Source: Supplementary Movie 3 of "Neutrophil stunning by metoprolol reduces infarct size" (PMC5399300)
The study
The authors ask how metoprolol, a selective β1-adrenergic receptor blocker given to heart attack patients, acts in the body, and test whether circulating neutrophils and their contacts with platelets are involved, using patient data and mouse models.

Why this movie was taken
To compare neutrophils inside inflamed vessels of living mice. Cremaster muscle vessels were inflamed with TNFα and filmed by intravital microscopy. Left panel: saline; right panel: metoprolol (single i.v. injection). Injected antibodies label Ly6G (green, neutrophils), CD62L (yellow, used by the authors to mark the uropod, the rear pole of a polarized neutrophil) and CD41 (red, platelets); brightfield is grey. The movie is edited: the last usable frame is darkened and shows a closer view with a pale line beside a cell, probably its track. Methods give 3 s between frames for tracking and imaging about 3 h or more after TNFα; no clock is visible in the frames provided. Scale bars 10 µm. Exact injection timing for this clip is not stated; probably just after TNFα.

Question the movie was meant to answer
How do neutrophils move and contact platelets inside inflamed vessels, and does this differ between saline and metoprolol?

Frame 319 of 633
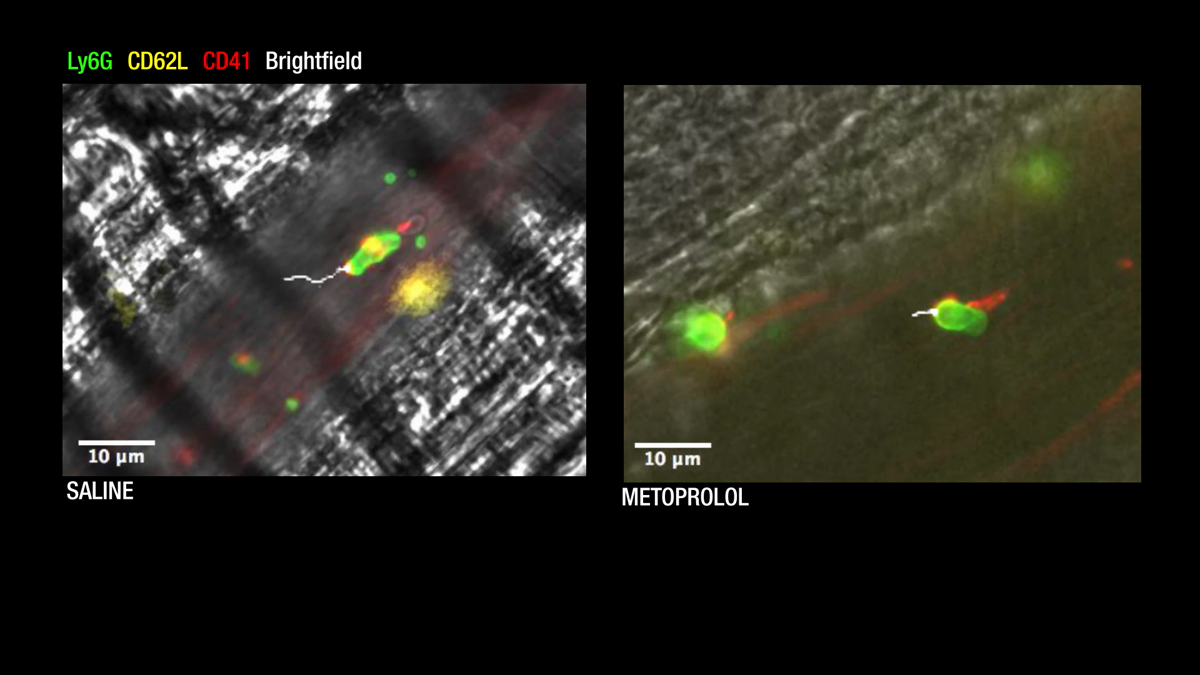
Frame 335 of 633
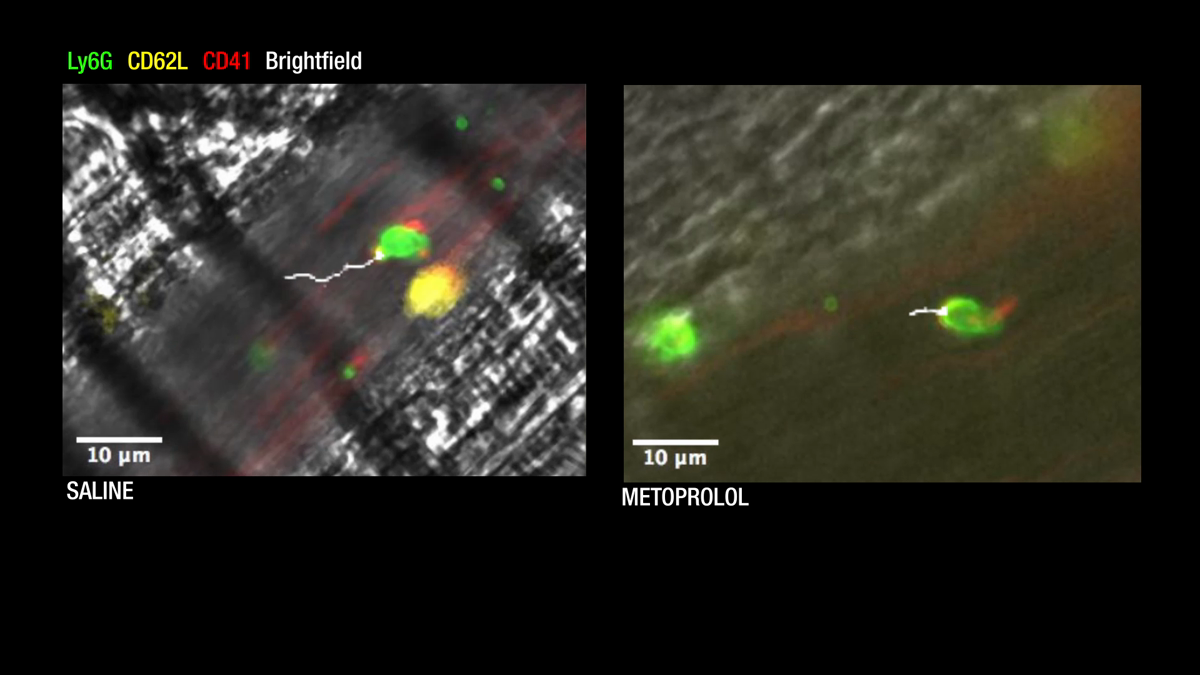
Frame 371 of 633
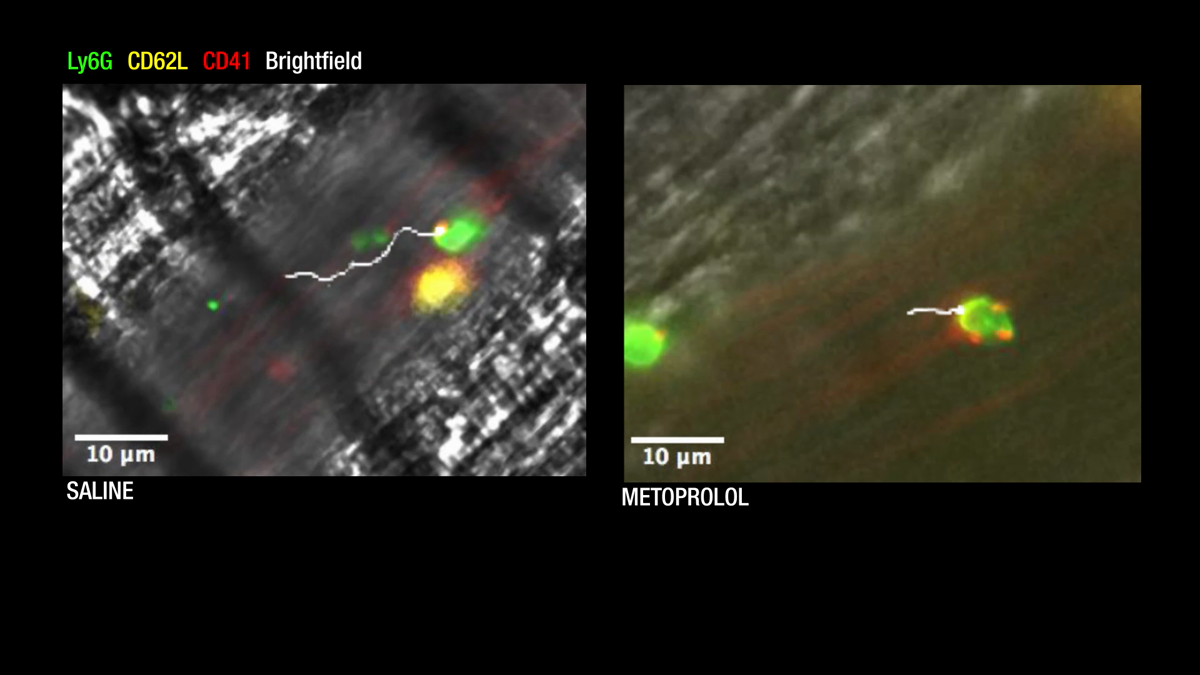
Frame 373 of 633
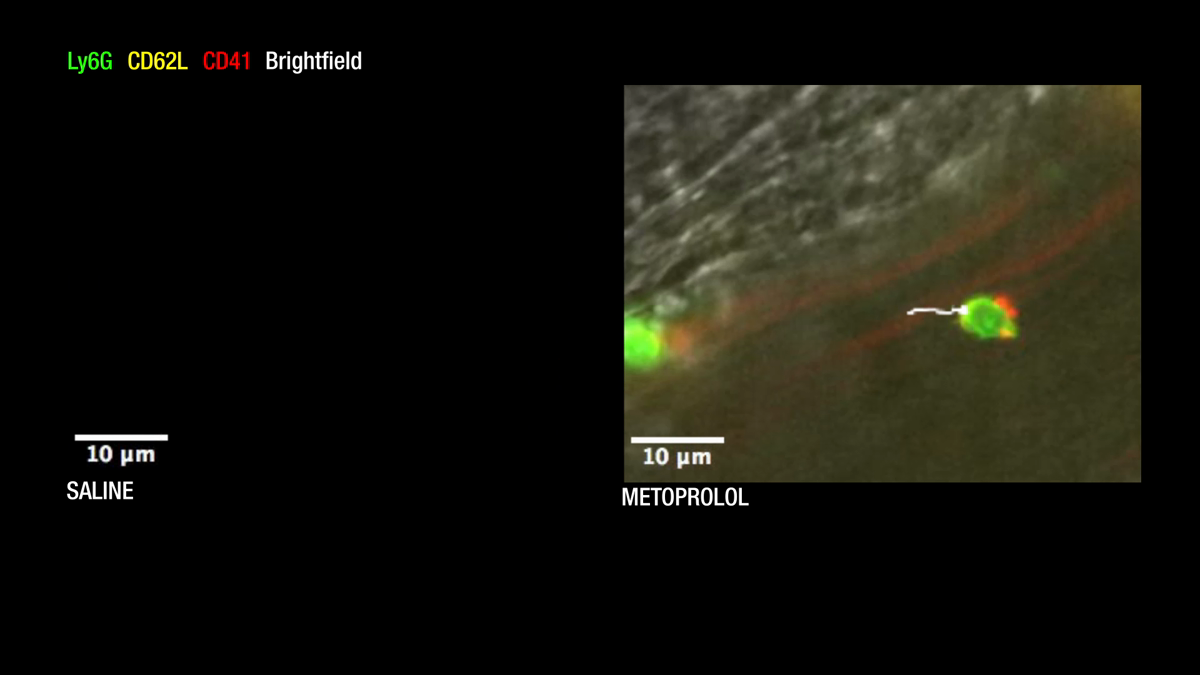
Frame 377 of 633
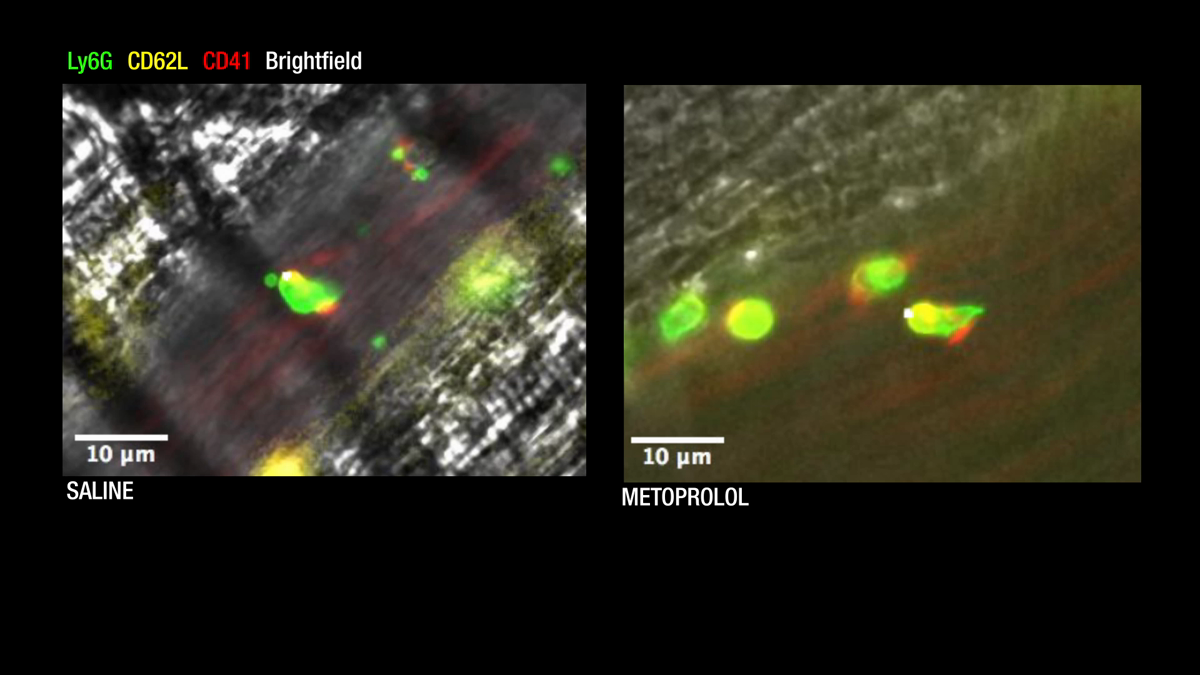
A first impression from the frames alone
The neutrophil's rear pole swings to the shoulder where CD41 had already gathered. At 335 the track ends at one rear corner. At 341 CD41 lies on the neighbouring rear shoulder, and by 359 the tapered rear with CD62L is on that side with CD41 at its tip. Platelets are known to bind uropod PSGL-1 and guide crawling, but the usual picture is that an existing uropod catches platelets. Here the order hints that platelet engagement could bias where the rear pole settles, perhaps through PSGL-1 signalling to myosin. This is a single turn, and the replays are not repeats.

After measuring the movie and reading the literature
Neutrophil turn begins before platelets gather behind
In one crawling white blood cell, platelets reached a rear shoulder about 3 seconds before the tail moved there, but the body had already started turning, and over the whole clip the side where platelets sat did not predict the tail's movement better than chance.

What cannot be tested comes first: there is one saline cell with one such turn, no blockade of platelet binding, and the other movies are 3D tissue renderings. The replays are the same footage.

Part of the description is right. The upper rear shoulder of the cell carries little CD41 at 461-465 and much at 467-473. The tapered rear then moves about 2.3 µm to that side by 477. The tissue is still.

The order behind the idea does not hold for the whole cell. Of the 58° turn, 15° are complete before CD41 returns to the shoulder and 24° by the image in which it appears. Nearly all of that early rotation is the body swinging about a nearly fixed rear; the rear's own sideways move comes second, and each contributes about half. A measure free of the authors' tracking dot also turns early. Across the clip, the saline cell's body steps precede matching rear steps by 6-9 s (r -0.48 and -0.41, beyond all 33 time shifts). I read this turn as body-led, with an existing rear pulled into line. This agrees with work in neutrophil-like cells showing a front that steers and a rear that resists new inputs (PMC8595366). The forces are inferred.

Would the side of CD41 predict where the rear goes? In the saline cell the rear moved toward the CD41 side in 11 to 13 of 17 images at one to four images' delay, which looks favourable to the platelet idea. But CD41 lies on the upper side in 30 of 41 images and the rear drifts upward in 28 of 40 steps, so time-shifted data give nearly as many hits (p 0.12-0.52). In the metoprolol cell the counts are 8-9 of 16-17. In the larger turns the rear moved toward the CD41 side in 3 of 7. At 411-421 CD41 rose on the upper side while the cell turned the other way by 30°.

Several results go against my reading or limit it. CD41 was on the shoulder at 455-459, before the turn. Body movement makes up at least half of only 5 of 7 larger turns. The metoprolol cell's body-to-rear lag changes sign between 3 and 6 s. CD62L cannot be separated from CD41 over Ly6G in this composite.

The paper counts contacts at each pole (Fig 5g,h) and does not order contact against turning; Fig 6 and the supplementary text add nothing on it. Platelet steering is not supported here, and a weak effect is not excluded. What remains is one neutrophil turn with passing platelet contacts.

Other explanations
1. Platelet contact biases where the rear settles (first reader). About 10%. For: the 3 s order at 467-473, raw hits 11-13 of 17. Against: no excess over time-shifted data (p 0.12-0.52), the opposite 30° turn at 411-421, the tip moving toward the CD41 side in only 2 of 4 saline and 1 of 3 metoprolol larger turns (3 of 7), and 8/17, 8/16, 9/16, 9/16 in the metoprolol cell. Weak effects cannot be excluded with one cell.

2. Bound platelets are carried rearward or collect at the uropod, so shoulder CD41 follows polarity. About 13%. For: by 477-501 front CD41 is lost and what remains is at the rear; chemoattractant-driven PSGL-1/flotillin capping into the uropod is known (PMC2671458). Against: platelets cannot be followed singly at 3 s; front loss may be detachment.

3. Display and imaging artefact as the cause of the apparent order. About 12%. CD41 over Ly6G and CD62L alone both appear yellow; the hand-placed tracking dot covers the tip; focus changes at 461 and 487; flowing platelets may be misregistered between channels (inference).

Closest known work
Nearest opened: PMC8595366, neutrophil-like cells: polarized neutrophils often steer the original front in U-turns, and a strong rear is refractory to receptor input through myosin II. Same: a stable rear during turning. Differs: in vitro, no platelets or flow. Left as new: only a single in vivo example with platelet positions recorded, which is not a new principle.
PMC5399300 (source, opened): same movie; contacts at uropod and leading edge; no turn-by-turn order.
PMC2671458 (opened): flotillin/PSGL-1 capping to the uropod after chemoattractant; flotillin caps form without PSGL-1. No platelets.
PMC9692129 (opened): P-selectin/PSGL-1 gives sub-second local integrin activation; makes a local effect plausible; no rear reorientation in the passages read.
PMC5116072 (opened): platelets may use the PSGL-1-rich uropod to bind; not steering.
PMC11552338 (opened): crawling near thrombi; term search gave nothing on uropod or turning order.
PMC4280847 and PMC2772164 (requested from memory) were not in the open collection: unchecked, and the likeliest place for platelet-dependent receptor redistribution.

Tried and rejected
Replays as repeats: rejected, same footage. Tissue drift: rejected. Automatic yellow = CD62L segmentation: rejected, it also takes CD41 over Ly6G (24 to over 1000 px). First masks were clipped in some images; masks were redone at three thresholds, though 423 and 443-451 remain imperfect. In a check I had counted an 18° return toward CD41 after 423 as partial support for platelet steering; with better masks it is 0-1° and is withdrawn. In a check rotation went toward the CD41 side in 7, 5, 7 and 5 of 16; with better masks and tip movement instead of rotation the raw counts rise to 11-13 of 17 but do not exceed shifted data. Of 54 lag correlations in a check a few reached p near 0.03 with changing signs; not used. Body-to-tip lags were also several tests (7 per cell), from noisy centroids.

